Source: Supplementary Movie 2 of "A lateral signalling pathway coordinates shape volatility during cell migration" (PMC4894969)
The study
The authors use human MDA-MB-231 breast cancer cells, stimulated to migrate with active conditioned medium (ACM, exosome-containing medium from fibroblast L cells), to test what planar cell polarity proteins, including Prickle1 (Pk1), do in single migrating cells. They knock proteins down with siRNA and film the cells.

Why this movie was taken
It is the Pk1 knockdown condition in a set of actin movies that also includes a control siRNA and other knockdowns. The cell stably expresses YFP-actin (shown in green, brighter where there is more actin). It was transfected with siRNA against Pk1, treated with ACM three days later, and filmed from 4 h after ACM by spinning-disc confocal microscopy. Single panel, one cell, 70 frames, 6 s apart, about 7 min in all. No clock or scale bar is visible in the frames supplied.

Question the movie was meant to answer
How do the cell edge, the cell outline and the actin network behave over several minutes in an ACM-treated cell with Pk1 knocked down?

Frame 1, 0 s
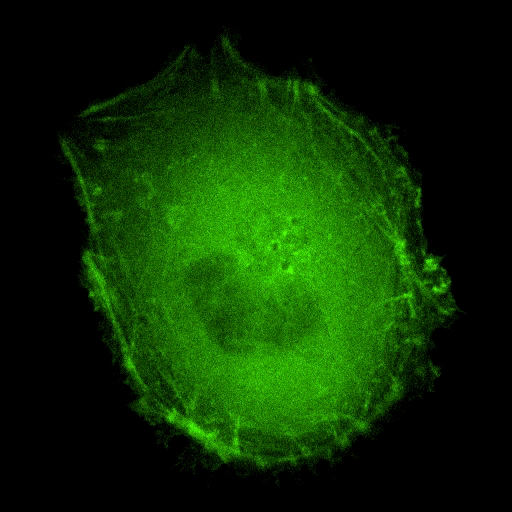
This breast cancer cell moves by coupling two actin machines. Branched filaments polymerise against the membrane and push out lamellipodia and ruffles, while myosin-bound bundles anchored at adhesions pull the margin in. A migrating cell normally keeps these in separate zones, and in ACM-treated cells protrusions form, retract and re-form as the cell explores. Prickle1 is thought to help organise that asymmetry, partly through local control of Rho signalling and adhesion turnover in other work. The movie asks what edge and network do when Pk1 is depleted.

At this moment the cell is broad and well spread, with no single dominant front. Thick actin bundles follow much of the margin. At the end farthest from the nucleus, concave arcs hang between pointed corners, the shape expected of contractile cables strung between adhesions, and short radial bundles probably end at adhesions too. One flank carries actin-rich, curled folds, probably ruffles, and fine spiky fringes lie outside the bundles along much of the remaining edge. The interior glow is probably largely unpolymerised YFP-actin, which is sparser in the dark, indented nucleus; small actin-ringed vesicles sit near its indentation. One frame cannot show which edges are advancing, or attribute this layout to Pk1 loss.

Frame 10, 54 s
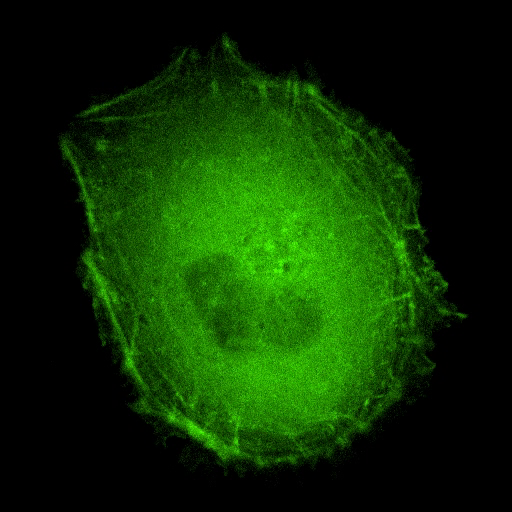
Actin is turning over quickly at the margin, but the cell gains no ground. The curled folds on the ruffling flank hold an open loop for about 20 s, then shrink into scattered actin clumps by 54 s, which fits a ruffle collapsing as its branched filaments disassemble; tilting out of the optical section could also dim it. Just beside it, the cell draws out a thin pointed spike, and farther along the same flank a short bundle perpendicular to the edge assembles from about 24 to 36 s and persists. Both are probably bundled filaments, perhaps a filopodium and a retraction or adhesion-linked fibre.

Away from the edge, between the nucleus and the upper cable of the opposite flank, a small actin ring present from the start fades almost completely by 54 s, probably a short-lived dorsal structure. The actin-ringed vesicles at the nuclear indentation rearrange but persist.

The concave arcs, their corners and the thick marginal cables barely move, supporting the idea that adhesions anchor them under balanced tension. Protrusive activity is thus local and short-lived, without a broad lamellipodium; whether Pk1 loss causes this needs the control.

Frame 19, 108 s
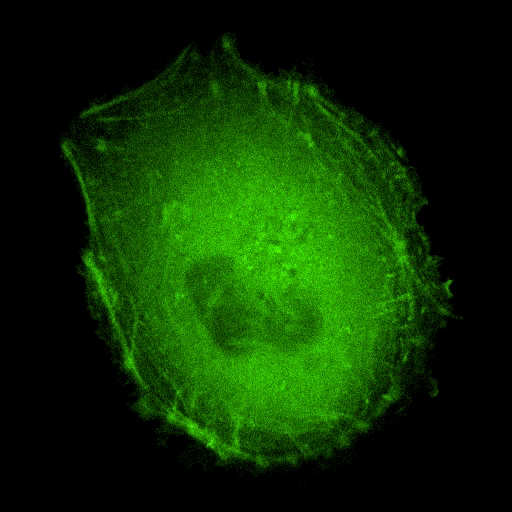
The ruffling flank keeps remodelling its branched actin without turning it into advance. The perpendicular edge bundle near its upper end is lost within about 30 s, and the margin there is left as a scalloped notch bordered by thin, actin-rich folds. The pointed spike fades, while a new curled fold brightens just beside it by 108 s. Assembly and disassembly thus alternate between neighbouring patches, probably because local bursts of Arp2/3-driven polymerisation are soon undone by filament disassembly and retraction.

Slightly inward, a short radial bundle present since 0 s persists, and from about 66 s fine parallel bars assemble beside it, which favours an adhesion-linked actin array over a filopodium. The thick cables and concave arcs again hold almost still, so contractile tension remains close to balanced; outside the cable at the rounded end, however, a thin ragged veil loses about 40% of its actin signal, probably retracting.

Away from the edge, the actin ring that had faded re-forms at the same site from about 60 s as a wider, incomplete arc and lasts to 108 s. Loss and reassembly in one place suggest a recurring dorsal ruffle rather than a stable vesicle. No leading edge has emerged, though under two minutes is short for judging polarity.

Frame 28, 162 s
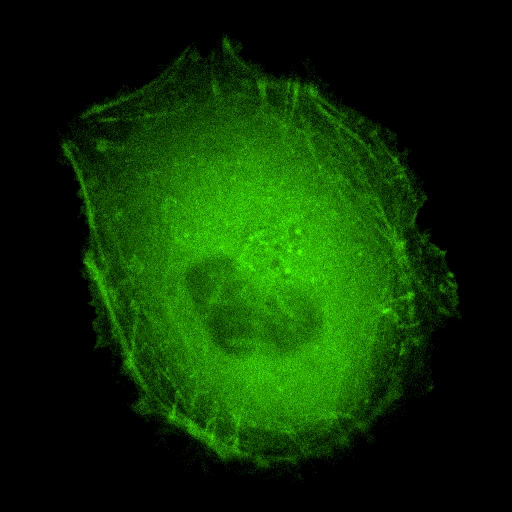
The ruffling flank now makes a small, real gain, but only in one patch. The curled fold closes into a ring by about 126 to 132 s, widens along the edge by 144 s, then breaks into clumps as thin lamella fills the space between it and the neighbouring spike, leaving a ragged lobe by 162 s. Probably branched actin carried membrane outward here as the ruffle collapsed; a fold flattening onto the substrate could look similar. Farther along this flank, a smaller fold fades, so gain and loss still coexist.

Behind the lobe, the short radial bundle does not simply persist: it gathers actin at both ends while its middle thins, and short cross-bars form beside it. This suggests adhesion or contractile remodelling, which YFP-actin alone cannot distinguish. Pointed fringes also grow clearer beyond the cable on the opposite flank. The arcs and main cables stay put, so these local protrusions have not been converted into whole-cell advance.

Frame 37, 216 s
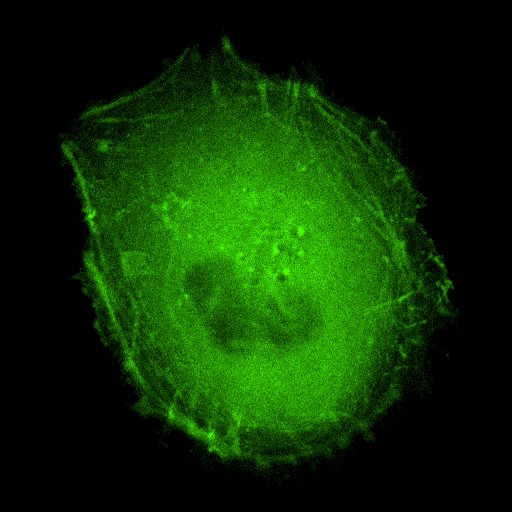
The cell now assembles actin away from its margin as well as along it. Between the nucleus and the opposite flank, the recurring actin ring brightens and widens from about 180 to 204 s, then breaks into clumps by 216 s; a second, smaller ring closer to the marginal cable grows and opens into a fan. Repeated formation and breakup at one site favours circular dorsal ruffles, which on fibroblasts re-form in place with gaps as short as a minute [PMC4289068], though macropinocytic cups remain possible. Nearby, the upper marginal cable gathers its first actin clumps from about 200 s.

On the ruffling flank, actin clumps in the lobe join into a wavy ribbon along its rim by about 192 to 204 s, then crumple as the tip draws back by about 2% of the cell's length, so the lobe's gain is not extended. Behind it, the remodelling radial bundle becomes one thinner, straighter fibre reaching farther inward, probably through bundling under tension from an adhesion, and a second short bar lies beside it. The concave arcs and main cables barely move, so the cell still gains no net ground.

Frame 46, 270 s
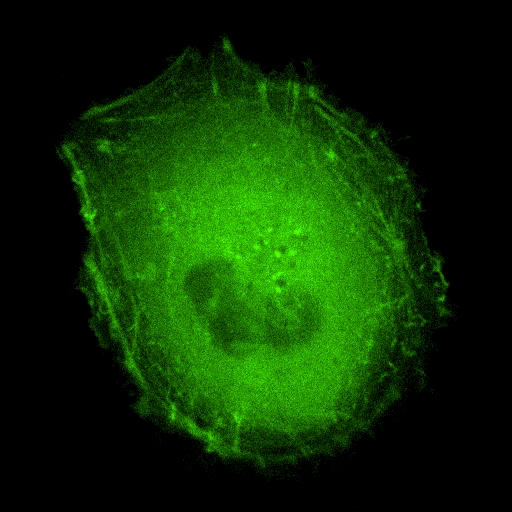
The cell runs another cycle of building and dismantling actin, mostly in place. On the ruffling flank, the lobe's clumps reorganise into a looped fold from about 222 s, join into a wavy ribbon along its rim by 240 to 252 s, then thin and fragment by 270 s. The tip ends close to where it began, so the lobe repeats its earlier cycle of roughly a minute without extending, probably because polymerisation there is matched by retraction and disassembly.

On the opposite flank, small loops of actin build along the upper cable, which stays in place. Protrusive assembly is therefore no longer confined to one side, and it occurs on top of a contractile bundle rather than in a separate zone.

Between that flank and the nucleus, the clumps and the smaller ring dwindle after 240 s and are almost gone by 270 s. No durable vesicle is left there, which favours transient dorsal ruffles over macropinocytic uptake, without excluding it.

The straight radial fibre behind the lobe fades from about 228 s to a faint trace, and short curved fragments appear in the lamella beside it; its adhesion or tension may have weakened. The concave arcs and main cables still hold position.

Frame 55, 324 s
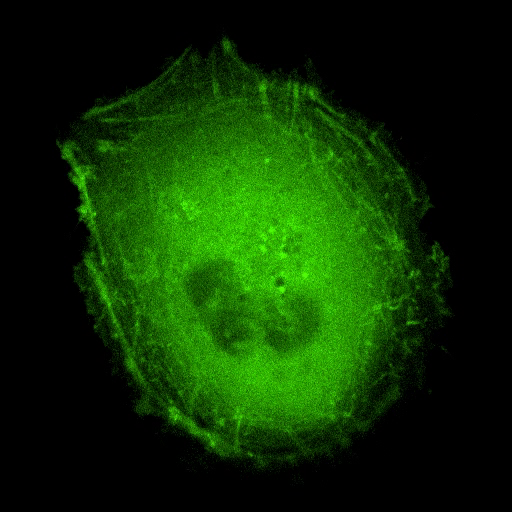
Both flanks now build actin at once, still without moving the cell. On the ruffling flank, the lobe's rim ribbon breaks up as its upper part pushes out a thin sheet from about 276 to 294 s, roughly 10 pixels or 2 to 3% of the cell's length, then crumples into a ragged lobe by 324 s. In the adjoining lamella, the margin also starts to push out after about 300 s, with a thin actin rib just behind it. The edge between them hardly moves, so the deepening notch forms mainly because its two sides advance, suggesting that protrusion is controlled patch by patch.

On the opposite flank, folds and clumps wrap the upper cable, whose local actin signal reaches well over twice its early level by 324 s. Probably branched actin is assembling right along a contractile bundle.

Behind the lobe, the radial fibre regains actin from about 300 s as a shorter, kinked segment. Its bend argues against a taut fibre and fits local reassembly or a small fold. The arc corners hold, but just inside them a transverse bundle and a short bar have lengthened, probably contractile reinforcement, though a slight focus shift could also reveal them. At the nuclear indentation, a vesicle that excludes YFP-actin persists with an actin spot on its rim.

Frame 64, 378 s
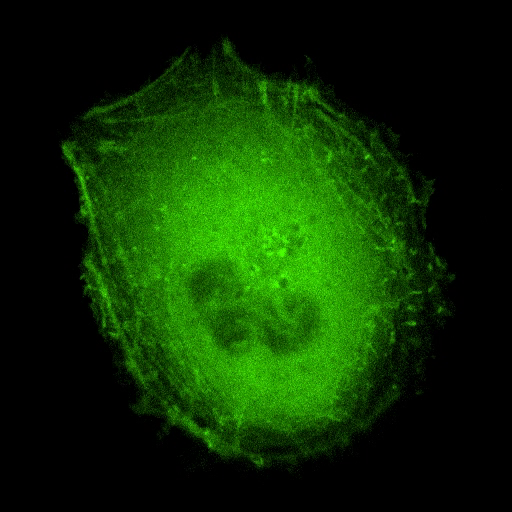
Actin disassembly now dominates in several patches, both at the edge and inside the cell. Between the nucleus and the upper cable of the flank opposite the ruffles, the clumps that had re-formed by 324 s shrink to a couple of spots by 360 s and are nearly gone by 378 s. A faint curved patch closer to the marginal cable is lost by about 348 s. This again fits short-lived dorsal actin assemblies. The separate cluster around the vesicles at the nuclear indentation persists.

On that same flank, the irregular clumps along the upper cable dwindle and the margin smooths, while the fringe beyond the lower cable sharpens into short spikes by 372 to 378 s. Branched actin there is probably giving way to small bundles, perhaps retraction fibres.

The ruffling lobe pushes out a short point by about 348 s, then pulls it back as the lobe breaks into scattered short rods. The margin next to it peaks at about 336 s and recedes, leaving a curled fold that ends as a pointed projection. Farther toward the rounded end, the thin lamella on this flank loses ground and dims, by retraction or a focus change. The concave arcs hold, so activity still shifts between patches without setting a front.

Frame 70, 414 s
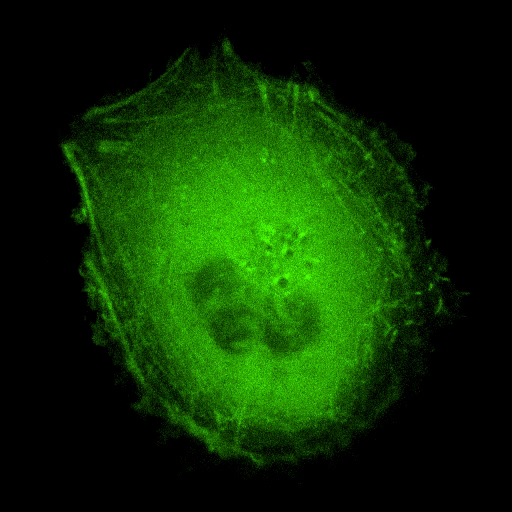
The cell keeps its contractile frame while its protrusions go on cycling in place. On the ruffling flank, the pointed projection crumples into a ragged fold, and the lower half of the neighbouring lobe pushes out a faint thin sheet from about 384 s, a gain of about 4% of the cell's length by 408 s. Its scattered rods give way to thin, branching spikes by 414 s. Polymerisation has probably restarted there, but again in one patch. Behind it, a forked bundle assembles beside the remains of the radial fibre, while the long cable breaks into puncta.

On the opposite flank, the spikes beyond the lower cable blur and small rounded folds appear, so if they were retraction fibres they did not last. At the concave arcs' end, the short bar inside one corner keeps its thickness and lengthens only slightly, which suggests its growth is nearly complete.

Inside the cell, the dorsal patch stays dispersed, whereas the cluster at the nuclear indentation persists and spreads around several actin-excluding vesicles, favouring vesicle-associated actin there. Over seven minutes, local turnover never becomes whole-cell advance.

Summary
This ACM-treated breast cancer cell couples two actin systems: probably branched filaments that push out ruffles and small protrusions, and bundles, probably myosin-bound, that hold the margin between adhesions. From 0 to 414 s the second system keeps the cell's shape while the first turns over without producing advance. On the ruffling flank, curled folds collapse by 54 s, a ragged lobe fills out by 162 s, its rim rebuilds and fragments between about 190 and 290 s, and it pushes out again briefly near 290, 348 and 408 s, by only 2 to 4% of the cell's length each time. On the opposite flank, folds build along the upper cable from about 200 s, peak near 324 s and dwindle. The concave arcs and their corners stay almost fixed. The long cables keep their position but not all their strength: the one behind the ruffles is broken into puncta by 414 s. The thin margin toward the rounded end slowly recedes or dims.

Inside the cell there are two actin sites. A patch between the nucleus and the upper cable on the opposite flank is present at 0 s, fades and re-forms repeatedly, and is gone by 414 s, as expected of circular dorsal ruffles, which recur in place in fibroblasts [PMC4289068]. A cluster around vesicles at the nuclear indentation persists throughout.

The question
The movie answers the descriptive question clearly for this cell, but says only partly what Pk1 does. With Pk1 knocked down, the cell keeps almost the same rounded outline for seven minutes (compare 0, 216 and 414 s), with about 3% less area at the end. Its edge forms small, short-lived folds and spikes, first mainly on one flank (108, 162 s) and later on the opposite one too (324 s), without a broad lamellipodium or a stable front. Its network combines persistent peripheral bundles with quickly remodelled local actin.

The control-siRNA cell of the companion movie does not advance over seven minutes either, and its ruffles also cycle, so lack of advance here cannot be read as the Pk1 effect. What differs is the layout. The control cell concentrates its actin-rich ruffles in a few persistent lobes separated by smooth, concave, cable-lined edges; the Pk1-depleted cell is compact, and folds and fringes lie along much of its cable-lined margin. This fits weaker separation of protrusive and contractile zones. In other work Prickle1 restricts Rho-GAP localisation at the edge and promotes adhesion disassembly [PMC6734648]. With one cell per condition and no measure of knockdown, the comparison is suggestive only.

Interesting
An actin spot inside one arc corner (0 s) elongates into a bar, roughly doubling its area, mostly by about 290 s. It could be a stress fibre growing from a maturing adhesion, which would fit slowed adhesion turnover: in the companion paxillin movies, one cell each, about 20% of adhesion area still overlaps after 30 min with Pk1 knocked down, against about 3% in the control. I am confident of the growth, less so of the cause. Filming paxillin and myosin light chain with actin in the same control and Pk1-depleted cells would test it.

Actin spots repeatedly border vesicles that exclude YFP-actin at the nuclear indentation (216, 324, 414 s). They could drive endosome sorting or movement, or surround macropinosomes. I am fairly sure of the association, unsure of vesicle identity. Rab5, Rab7 and WASH markers, with dextran uptake, would separate these.

The nucleus looks like one indented body at 0 s but three dark lobes by 324 to 414 s. It could be deforming under cytoskeletal force, or focus drift could be revealing existing lobes. The ruffling flank and rounded end dim over the same period while the arc end does not, so a small tilt or focus change is plausible; my confidence in deformation is low. Z-stacks with a DNA and lamin label, with and without myosin inhibition, would decide.

